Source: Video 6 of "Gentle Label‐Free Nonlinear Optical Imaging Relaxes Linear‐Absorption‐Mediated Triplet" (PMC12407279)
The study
The authors ask how intense near-infrared femtosecond laser pulses harm unlabelled cells and tissues during laser-scanning microscopy, using chicken breast as the main test sample, and look for illumination settings that limit this harm.

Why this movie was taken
It tries the authors' fast-scanning microscope (eSLAM) on live animals. Wild-type, unlabelled C. elegans, grown with E. coli on agar, were put in a dish on a small piece of that agar. Excitation was at 1110 nm (60 fs pulses, 5 MHz, 14.4 mW on the sample). Four intrinsic signals, collected on the same side as the illumination, are overlaid in one panel: two-photon autofluorescence (yellow), three-photon autofluorescence (cyan), second-harmonic generation (green) and third-harmonic generation (magenta). No denoising was applied. The acquired field is 250 × 250 µm. Each frame took 0.33 s, with 1.37 s between frames; the printed clock runs from 0.00 to 409.63 s. No scale bar is printed.

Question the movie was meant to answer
What can be seen of the worms' anatomy and movement in the four signals, and do the worms or the signals change during repeated imaging?

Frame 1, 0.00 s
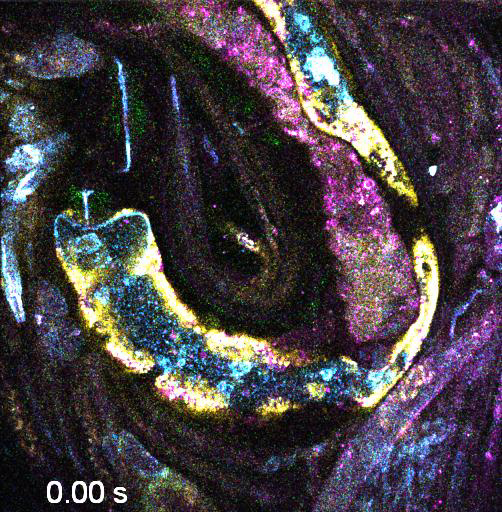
A live adult-sized C. elegans lies in a tight curve, with what are probably parts of other worms around it, and every signal comes from its own molecules. The worm is a feeding tube within a muscular body wall: the pharynx pumps in bacteria and crushes them, a valve passes them on, and a single-layered intestine digests them and stores fat and yolk.

The intestinal cells dominate two-photon autofluorescence, probably through their lysosome-related gut granules. They flank a wide lumen filled with speckled three-photon autofluorescence, probably ingested E. coli and digesta. At its front end the lumen flares into two lobes around a thin stem, probably the pharyngeal-intestinal valve. The straight line ahead fits the cuticle-lined pharyngeal lumen, and the faint second-harmonic signal beside it fits ordered myosin in pharyngeal muscle. The granular band rich in third-harmonic signal beside the intestine is probably gonad with oocytes, whose yolk and lipid droplets make strong optical interfaces.

Repeated scanning will test whether pumping, gut movement and posture persist, and whether autofluorescence rises or tissue breaks down, as photodamage might cause. At the start, the gut wall and lumen lining look continuous, with no obvious lesion; one frame cannot show whether the worm is moving.

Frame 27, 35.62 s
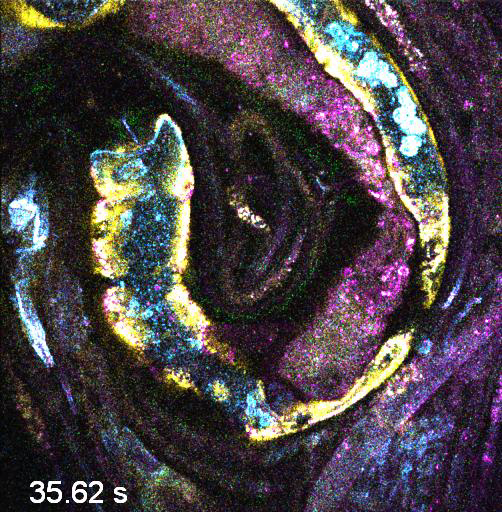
The worm is alive and crawling: its body wall muscle first swings the head, then drives the body forward around its curve. During the first 30 s the pharyngeal line swings and bends repeatedly, while the gut only shifts slightly back and forth. Between about 30 and 36 s the gut front advances roughly 50 µm headward, and the gonad and posterior gut follow it around the bend. Neighbouring structures largely hold their places, so this is not stage drift. Alternating dorsal and ventral contraction against the pressurized cuticle probably powers it.

The soft organs deform passively: the front gut lobes become lopsided, one drawn to a point, probably by the attached pharynx. Bright three-photon clumps in the posterior lumen mostly ride in with the body, so they do not show peristalsis. The gut's gap also travels with it, fitting a bend out of focus.

The gut wall shows no obvious rupture or sustained brightening. Pumping, normally several times per second, is too fast for this sampling, and the movement could be spontaneous or laser-evoked.

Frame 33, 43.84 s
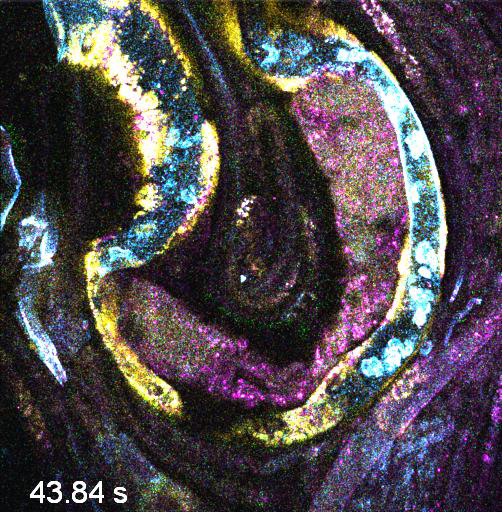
The worm keeps crawling forward, and its body wall muscle now bends the front of the body the opposite way. The foremost gut lobe leaves the field by about 41 s, but the other edge of the gut front stays at the border as the front turns, and from 41 s a line like its pharynx shows beyond it, so the head is probably already curling back. The gonad and luminal clumps follow around the curve, advancing roughly 100 µm in 8 s. The nearly straight anterior gut becomes an S, partly because the body bends alternately to its dorsal and ventral sides and partly because the gut swerves around the gonad's front end. Its wall bunches into folds on the inside of the new bend, so the soft epithelium yields passively.

The gut's narrow stretch and gap stay with the same tissue even as the bends change, so they are probably set by anatomy: the bulky gonad squeezes the gut flat and pushes part of it out of focus.

The strong three-photon signal lining the posterior gut belongs largely to a newly arrived segment, so it is not evidence of laser-induced brightening. I see no gut rupture, and coordinated movement argues against paralysis so far.

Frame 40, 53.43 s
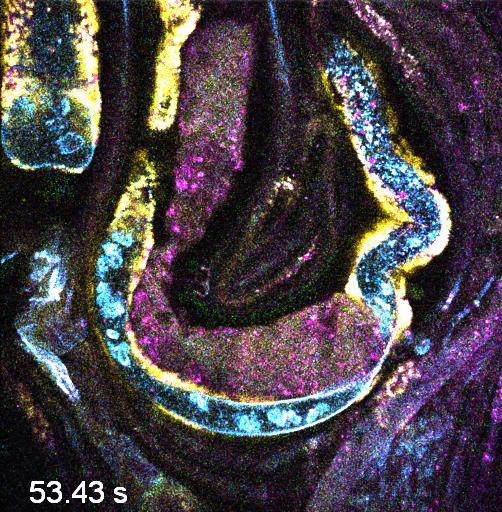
The worm keeps crawling forward and curls its front half back into a second U-turn. Its lobed gut front swings round at the field edge and from about 45 s slides back into view beside the straightening body, advancing away from the bend. A thin line and faint second-harmonic signal lie ahead of it, fitting the pharynx. The front stays partly visible through the turn, so it is probably the same worm's, although the top of the loop is out of view.

The gonad and luminal clumps slide through the lower bend, which roughly holds its place. Contraction therefore probably passes tailward along the body at about the speed the body moves forward.

Behind the gonad, a newly arrived gut segment folds sharply, its lumen packed with finer three-photon speckle. This kink travels with the gonad's rear end, as the front swerve does with its front end, so the gut is probably packed around its bulkier neighbour.

The gap still follows its tissue, and I see no rupture or slowing to paralysis.

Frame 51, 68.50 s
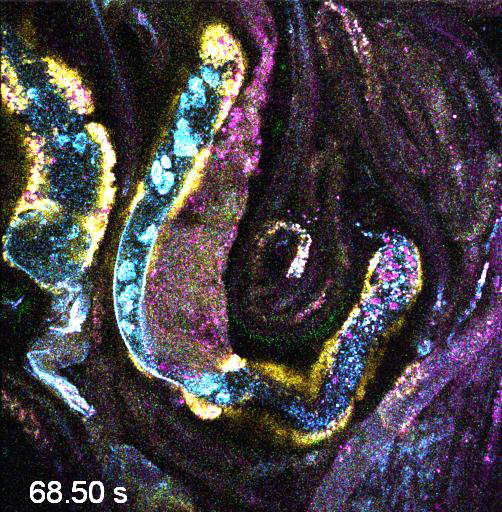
The worm keeps crawling forward, and the rear of its intestine is now in view. From about 59 s the gut ends behind the fold in a rounded tip, with a thin three-photon line trailing from it. This fits the intestinal-rectal valve and cuticle-lined rectum. The line points to the same side as the gonad, as expected if both are ventral. The tip advances about 7 µm/s after 60 s, somewhat faster than before, with its lumen still packed, so I see no defecation.

The re-entered gut front also advances some 50–60 µm, close to the shift of the gut beside the gonad, supporting one looped worm. Its wall buckles as the body bends, and I see no luminal contents spilling through the notch.

The bright crumpled structure ahead barely moved until the gut front nearly reached it, so any pharyngeal identity for it is doubtful; it may be shed cuticle or another worm. The fold and narrow stretch still travel with their tissue, and locomotion shows no decline.

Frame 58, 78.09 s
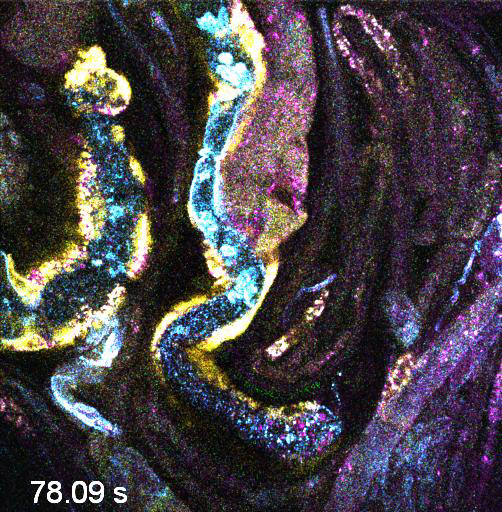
The worm keeps crawling forward, and its front half now turns out of the lower end of the second bend. The gut front slides past the crumpled structure and leaves the field by about 78 s, while that structure shifts only slightly; it is therefore not this worm's pharynx.

A dark notch in the front gut wall travels about 80 µm with its tissue and stays narrow, fitting a border between neighbouring intestinal cells better than a growing laser lesion. Behind it, a pinched, granule-rich gut stretch enters, with gonad-like tissue on the side expected if both limbs belong to one looped worm.

The rear gut sweeps round as the tail follows, refolding without spilling contents. The rectal line still trails and the lumen stays packed, so there is no visible defecation.

Inside the curl, a small granular hook straightens into a rod beside a thin line, probably a larva's gut and pharynx, moving itself or pushed by the adult. Locomotion shows no decline.

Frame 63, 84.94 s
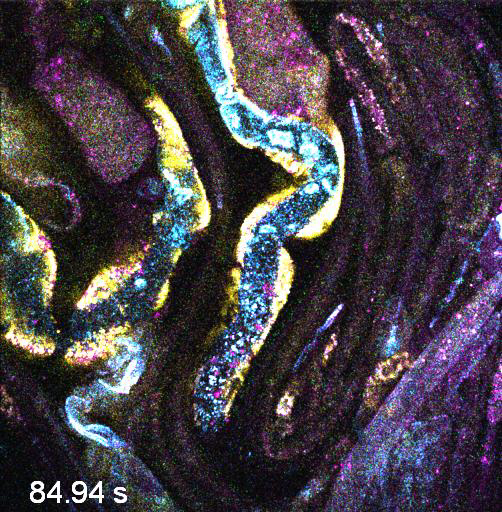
The worm keeps crawling forward, and its tail end clears the lower bend and straightens. The rear gut tip sweeps round behind the fold and then heads forward along the body's path. A rounded, granule-rich tissue enters beside the pinched front gut and advances with it by about 60–70 µm. This is probably the gonad's front end, strengthening the case for one looped worm.

The gonad's visible rear edge advances farther than a bright luminal constriction beside it, which moves only about 30 µm. The soft gut and gonad therefore probably slide past each other as the body bends, and the gut packs into a sharp fold behind the gonad. The constriction may mark a junction between intestinal cell rings.

The rectal line is no longer distinct, probably out of focus, and the rear lumen stays packed without visible expulsion. The probable larva shifts opposite to the adult's rear, so the adult is not simply dragging it along. Locomotion continues without spilled gut contents.

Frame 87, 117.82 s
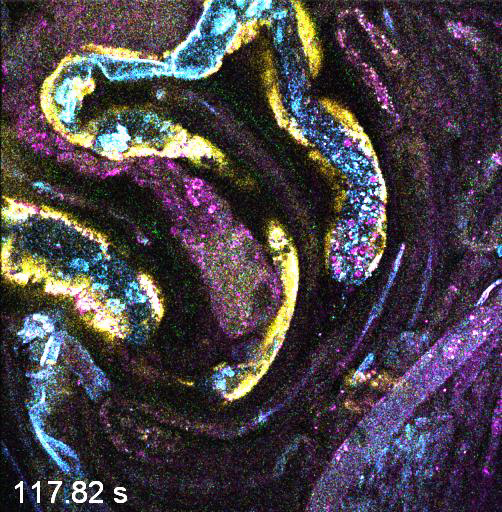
The worm crawls on, slows from about 100 s and is almost stationary by about 112 s. Its rear gut tip and the gonad advance at roughly 4-5 µm/s before 100 s, still at about 2-3 µm/s until 111 s, and then shift only a few µm. This is the first clear slowing; a spontaneous pause, crowding or a laser effect could each explain it.

The top of the loop has entered view, and the gut can be followed from the packed rear tip through the fold and around a tight U-turn toward the front limb. Apart from a short gap, this settles that the limbs belong to one worm. Gonad tissue lines the outside of that turn, then crosses the front limb and presses the gut into a thin strip against the body wall. Its third-harmonic rings probably outline lipid or yolk droplets.

The probable larva slides under the adult's loop, opposite to the adult's tail, then fades, probably leaving focus. The rear lumen stays packed, with no visible defecation, rupture or sustained brightening.

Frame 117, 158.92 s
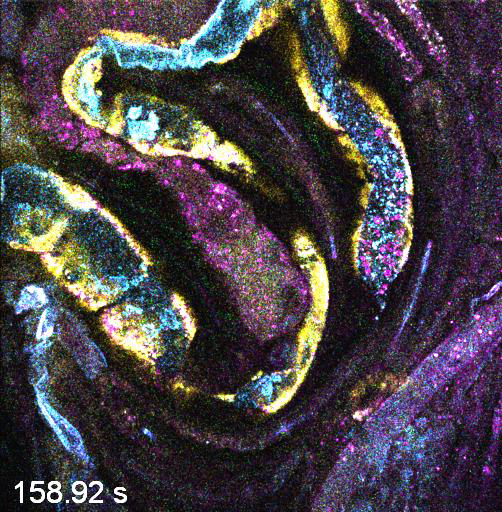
The worm's net forward crawling stays paused, but it is not paralysed: its front body slowly bends the other way, probably as body wall muscle contracts on the side facing away from the loop. The front gut steepens most between about 138 and 152 s, and its wall folds inward and opens a deep cleft on the concave side of this bend. The cleft is probably a border between intestinal cells, pinched by bending. Three-photon material stays inside the lumen, so this looks like buckling rather than rupture.

The loop's turn drifts sideways by roughly 10-15 µm, while the tail limb slides about 20 µm headward by 143 s and slips most of the way back, largely between 155 and 159 s. The neighbouring large worm hardly moves. Some front gut slips back into view, so the body shuttles in place rather than making a full reversal.

The rear lumen now tapers into a few trailing specks, probably where it meets the rectal valve. It remains packed. Well-fed worms usually defecate about every 50-60 s (PMC4657007), so expulsion may be suppressed, or brief events missed. Autofluorescence shows no sustained rise.

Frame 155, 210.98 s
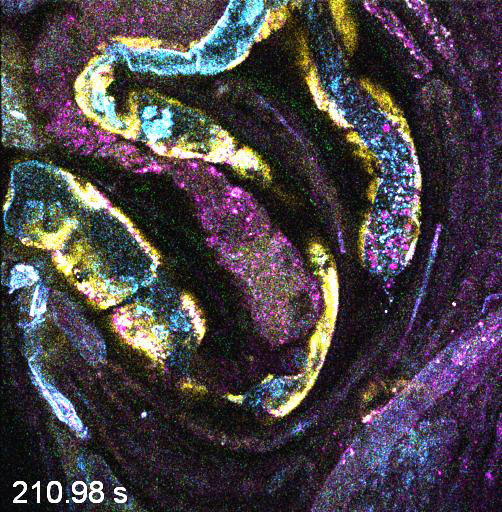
The worm's pause turns out to be restless: its body wall muscle straightens and rebends the front, and the body makes one brief forward lurch that it then mostly reverses. The front gut swings flatter until about 193 s and is steep again by 203 s. Between about 188 and 195 s the rear gut tip and the fold ahead of it both slide about 30 µm headward, the loop's luminal clumps and gonad 20-25 µm, and the front gut less than 10 µm; by 211 s most of this is undone. The tail limb therefore drives forward as a unit and the loop takes up the push. This fits a locomotor lurch better than the local tail contraction of defecation, although brief travel can accompany the defecation cycle (PMC4657007); the packed rear lumen shows no visible expulsion.

The gut cleft narrows as the front flattens and reopens as it rebends. This reversibility strengthens the case for mechanical buckling over a tear. A small dark spot in the wall, perhaps a nucleus or vacuole, does not grow as a spreading lesion would.

By 203 s the gut's blunt, concave front end is in view, probably where the valve attaches. Autofluorescence shows no sustained rise.

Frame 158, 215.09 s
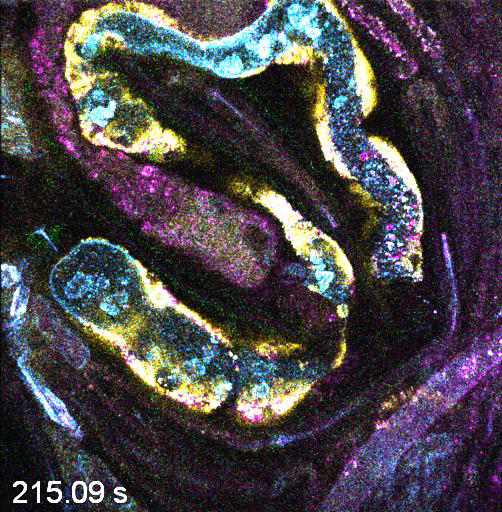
The worm, after holding nearly still until about 212 s, suddenly reverses. Its gut front draws back along the body's path by roughly 50 µm in under 3 s, faster than its earlier forward crawling, and gonad and luminal clumps slide tailward too. Body wall muscle is probably driving a wave headward. In C. elegans, command neurons trigger such escape reversals after touch, heat or harsh light, but they also occur spontaneously.

The rear gut tip shifts only a few µm while the gut ahead of it kinks anew, so the tail limb seems to absorb the push by buckling. The tip's square-cut edge probably reflects motion during the scan, so I cannot judge defecation.

A thin line with faint second-harmonic signal now lies just ahead of the gut front, fitting the pharynx. The gut cleft moves with its tissue but persists on the outside of the lower bend, so bending alone cannot explain it; a cell border still fits. The dark disc in the gonad's end is probably an oocyte nucleus. I see no spilled contents.

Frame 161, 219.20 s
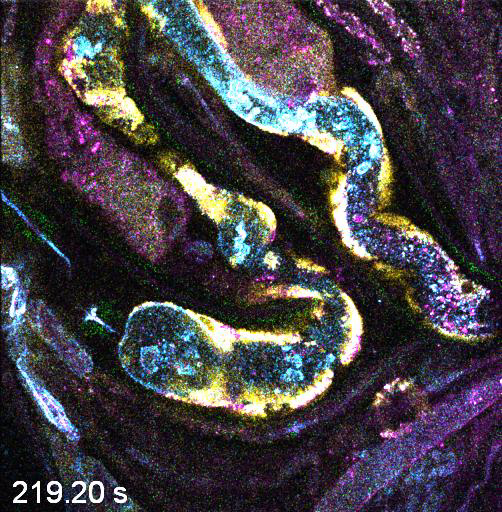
The worm keeps reversing, and its tail now joins in. The gut front retreats steadily by another 50 µm or so, at roughly 12 µm/s, and the gonad's front end backs up the other limb by a similar distance. The rear gut tip has moved only modestly by 216.5 s, then slides about 40 µm along a new, straighter heading. The tail limb therefore stops absorbing the push by buckling and begins to carry it backward, probably as body wall muscle there relaxes and rebends.

The gonad's rear portion re-enters and travels tailward, and the gut's sharp fold stays packed just behind it, again fitting organ crowding. The cleft rides round the bend and narrows without spilling contents, so a cell border remains likelier than a tear.

A forked three-photon line follows the gut front, with another thin line ahead, both flanked by second-harmonic signal; they probably mark the lumen on either side of the pharyngeal terminal bulb. The rear tip's square edge persisted at 216.5 s, so scan motion alone probably did not cause it.

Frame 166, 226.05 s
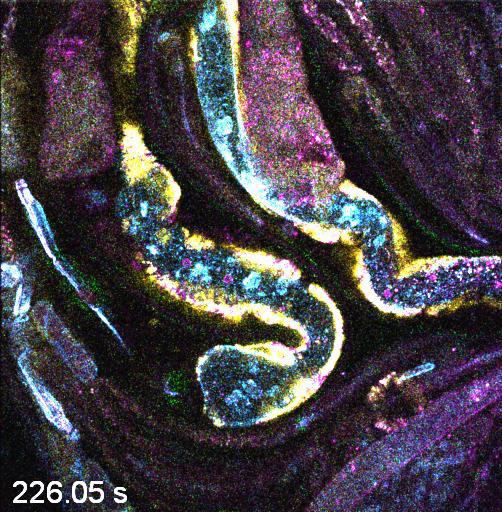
The worm keeps reversing, more slowly, and its pharynx is now laid out almost end to end. The gut front retreats about 40 µm at roughly 6 µm/s, half its earlier rate, while the bend behind it stays almost in place and tissue slides through. The tail limb swings onto a new heading and carries the packed gut tip out of view, so defecation can no longer be judged.

Trailing the gut front, the line with flanking second-harmonic signal now ends in a wider tube, some 35-40 µm long and so probably the anterior pharyngeal lumen together with the mouth cavity. About 135 µm separates this end from the gut front, close to a typical adult pharynx and supporting that identity. The forked line, which sat within the second-harmonic patch, may therefore be the grinder inside the terminal bulb rather than lumen beside it.

The gut cleft rides about 50 µm out of the bend and stays narrow, and the lumen behind it returns to view still walled in. This again argues against a spreading tear. Coordinated backing shows that muscle control persists.

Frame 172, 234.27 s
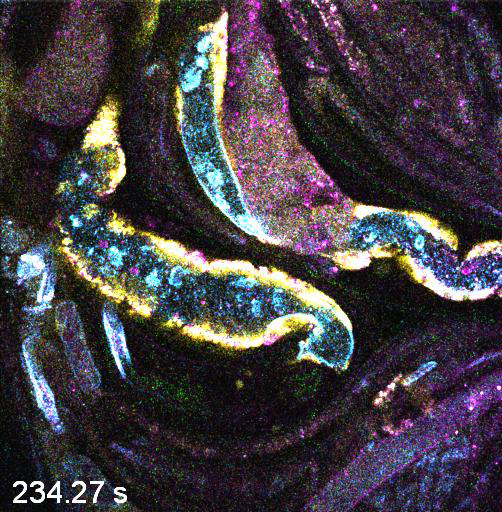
The worm keeps reversing at roughly 5–6 µm/s, and its head is now being drawn into the lower bend. The gut front retreats about 45–50 µm and hooks as it rounds the turn. The front of the pharyngeal line swings back about 75 µm and angles sharply against the fading rest, so neck and head are probably bending in turn as the body wave passes through them. Gut and gonad in the tail limb slide only some 25–30 µm, while the front limb also shifts outward, so the loop seems to take up part of the push.

The gut cleft travels nearly 50 µm with its tissue and closes to a seam as the wall straightens. This reversibility strongly favours a border between intestinal cells over a tear. Luminal clumps and droplets keep their spacing, so I see no peristalsis.

Autofluorescence shows no sustained rise.

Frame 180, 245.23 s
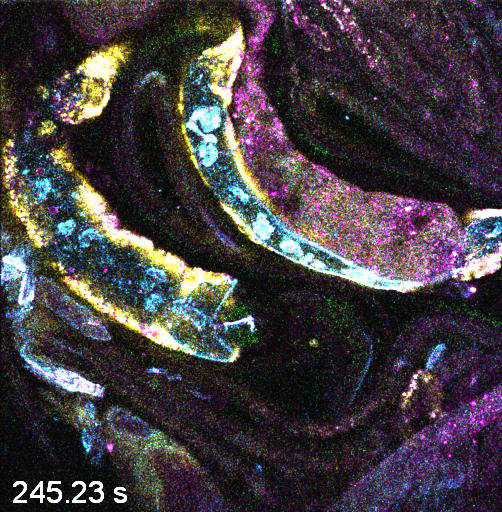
The worm keeps reversing, and its tail limb now keeps pace with its front. The gut front and the gonad's rear end both travel tailward by about 50-55 µm. The dark disc, probably an oocyte nucleus, rides along without growing. The loop therefore takes up less of the push than before, although the front limb still shifts outward. Gut front retreat peaks near 9 µm/s around 240 s, then slows to roughly 3 µm/s, so the reversal may be ending.

As the gut front leaves the lower bend, its hook unfolds into a blunt end and then two lobes around a forked three-photon line, set in second-harmonic signal. The line's stem is probably the valve channel and its fork the rear lumen or grinder of the terminal bulb. The pharyngeal line ahead swings around the bend, then fades, probably as the head leaves focus.

The lobes re-form without spilled contents, favouring passive bending over rupture, and autofluorescence shows no sustained rise.

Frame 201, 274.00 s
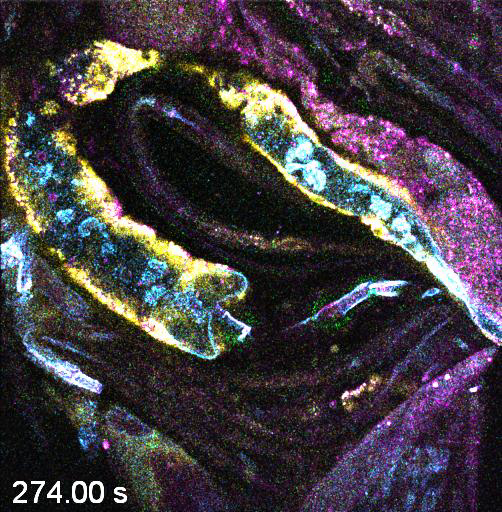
The worm's reversal ends at the front, but its rear half is still drawn slowly tailward. From about 249 s the gut front hardly retreats and its lobes round up around the valve, while the gut clumps in the other limb glide some 50 µm, at a steady 1–2 µm/s. That limb changes from a deep curve to nearly straight, and the tight U-turn relaxes into a broader arch. Gut path length through the turn changes little, so body wall muscle is probably unbending the loop and releasing stored slack rather than stretching the gut.

The pharyngeal line returns to focus by 249 s, flanked by second-harmonic signal, and its front tilts about 15 µm toward the other limb, so the head remains mobile.

A smaller U-bent worm, perhaps the larva, slides through its own bend inside the curl, its thin line following a granular band; if that line is pharynx, it is backing up.

Clumps keep their arrangement, and I see no rupture or sustained autofluorescence rise.

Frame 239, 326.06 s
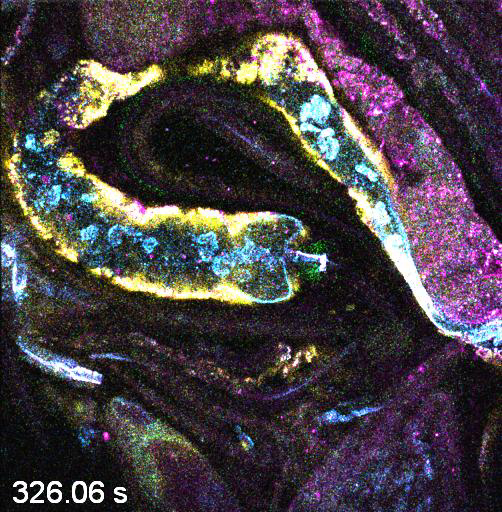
The worm ends its long reversal and starts forward again. Gut clumps in the rear limb glide another 30 µm or so tailward until about 300 s and stall, while the gut front settles back roughly 25 µm more by 318 s. Between 318 and 326 s the clumps return about 30 µm headward, while the gut front thrusts some 55 µm ahead. The rear limb also steepens and kinks, so body wall muscle is probably starting a new forward wave, though a brief lunge could look alike.

Before that, the head swings repeatedly toward and away from the rear limb, fitting exploratory head bending. The pharyngeal lumen angles sharply ahead of a wider stretch, rich in third-harmonic signal and flanked by second-harmonic signal. This stretch is probably the metacorpus, and the kink lies in the more flexible tube ahead. A cross-shaped mark about 15 µm ahead of the gut front, set in second-harmonic signal, strengthens the grinder identification; pumping remains unresolved.

The gut lobes flatten and re-form with their contents enclosed, and I see no lesion or clear, sustained autofluorescence rise. Renewed movement argues against progressive paralysis.

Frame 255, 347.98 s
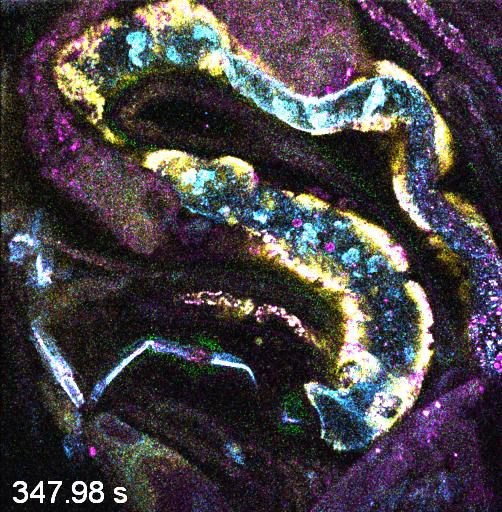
The worm now crawls forward in earnest, so the thrust at 326 s was the start of a sustained run rather than a lunge. Gut front and rear-limb clumps both advance roughly 110 µm, about 5 µm/s, so both limbs keep pace. Body wall muscle bends the head first around the lower turn; by 348 s the gut front has curved in after it.

The pharynx lies ahead, its line sharply bent in front of a bulb flanked by second-harmonic signal, supporting the metacorpus reading. The crumpled structure pivots as the worm's front end reaches it, so the worm probably pushes it.

The gonad's front end slides around the upper turn, squeezing the gut beside it, while a finely speckled gut segment zigzags in behind its rear end, again fitting organ crowding.

The front gut wall bulges inward around dark discs, perhaps nuclei of the first intestinal cells. Wall notches part on the bend's outer side without spilling contents. I see neither sustained autofluorescence rise nor locomotor decline.

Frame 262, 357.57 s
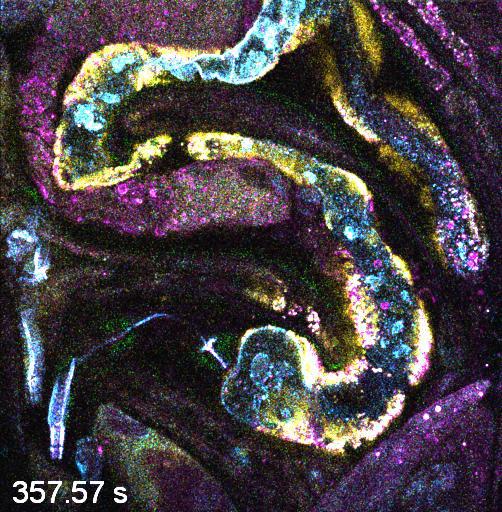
The worm keeps crawling forward at about 5-6 µm/s, and its head pushes past the crumpled structure. Body wall muscle swings the neck around until the wide front tube of the pharynx points away from the loop. The structure's near end is displaced about 20 µm, then parts from the head. It resembles the worm's own pharyngeal tube, so it may be another worm's pharynx, but that is a guess.

The gut front leaves the lower bend and rounds up behind the grinder, which reappears as an anchor-shaped mark in second-harmonic signal. From gut front to mouth the line spans about 135-145 µm, close to the earlier estimate.

The gonad's front end advances some 50-60 µm, pivoting as it clears the upper turn, and droplets in the gut lumen beside and behind it move about 35-45 µm. The two organs therefore travel largely together here, and bending alone could account for much of the small difference. The gut beside the gonad flattens and its short gap reopens, fitting local squeezing out of focus.

The rear gut tip re-enters, still packed, with no visible expulsion. I see no spilled contents, sustained autofluorescence rise or locomotor decline.

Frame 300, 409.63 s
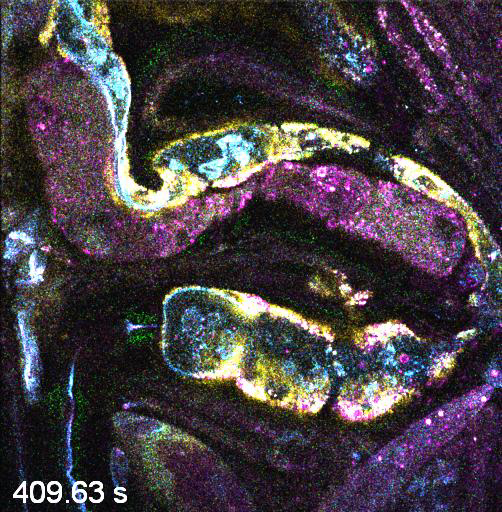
The worm's forward run fades after about 375 s into a slow creep, but its head still moves. The gonad's front end, with its dark disc, advances at about 3-4 µm/s until then and under 1 µm/s afterwards. Overall, the rear gut tip and the gut's gap advance roughly 100 µm but the gut front only about 40 µm. The lower turn bulges outward beyond the field, so the loop probably stores the difference, as it did during reversal.

The grinder stays in line with the nearly stationary gut front while the pharyngeal line ahead keeps tilting and kinking, showing that head and neck muscles still bend during this second slowdown.

The gonad squeezes the gut into a thin strip around a sharp new turn, yet the lumen lining stays continuous. The wall cleft now appears on both gut sides as a narrow seam, fitting a border between cell rings.

By the end I see no spilled contents, spreading lesion or sustained autofluorescence rise. Worms killed by injury emit a burst of blue fluorescence that typically sweeps along the intestine from front to back as gut granules fail (PMC3735983); no comparable wave of autofluorescence crosses this gut. Subtle damage remains possible, and without an unexposed worm the slowing's cause is unknown.

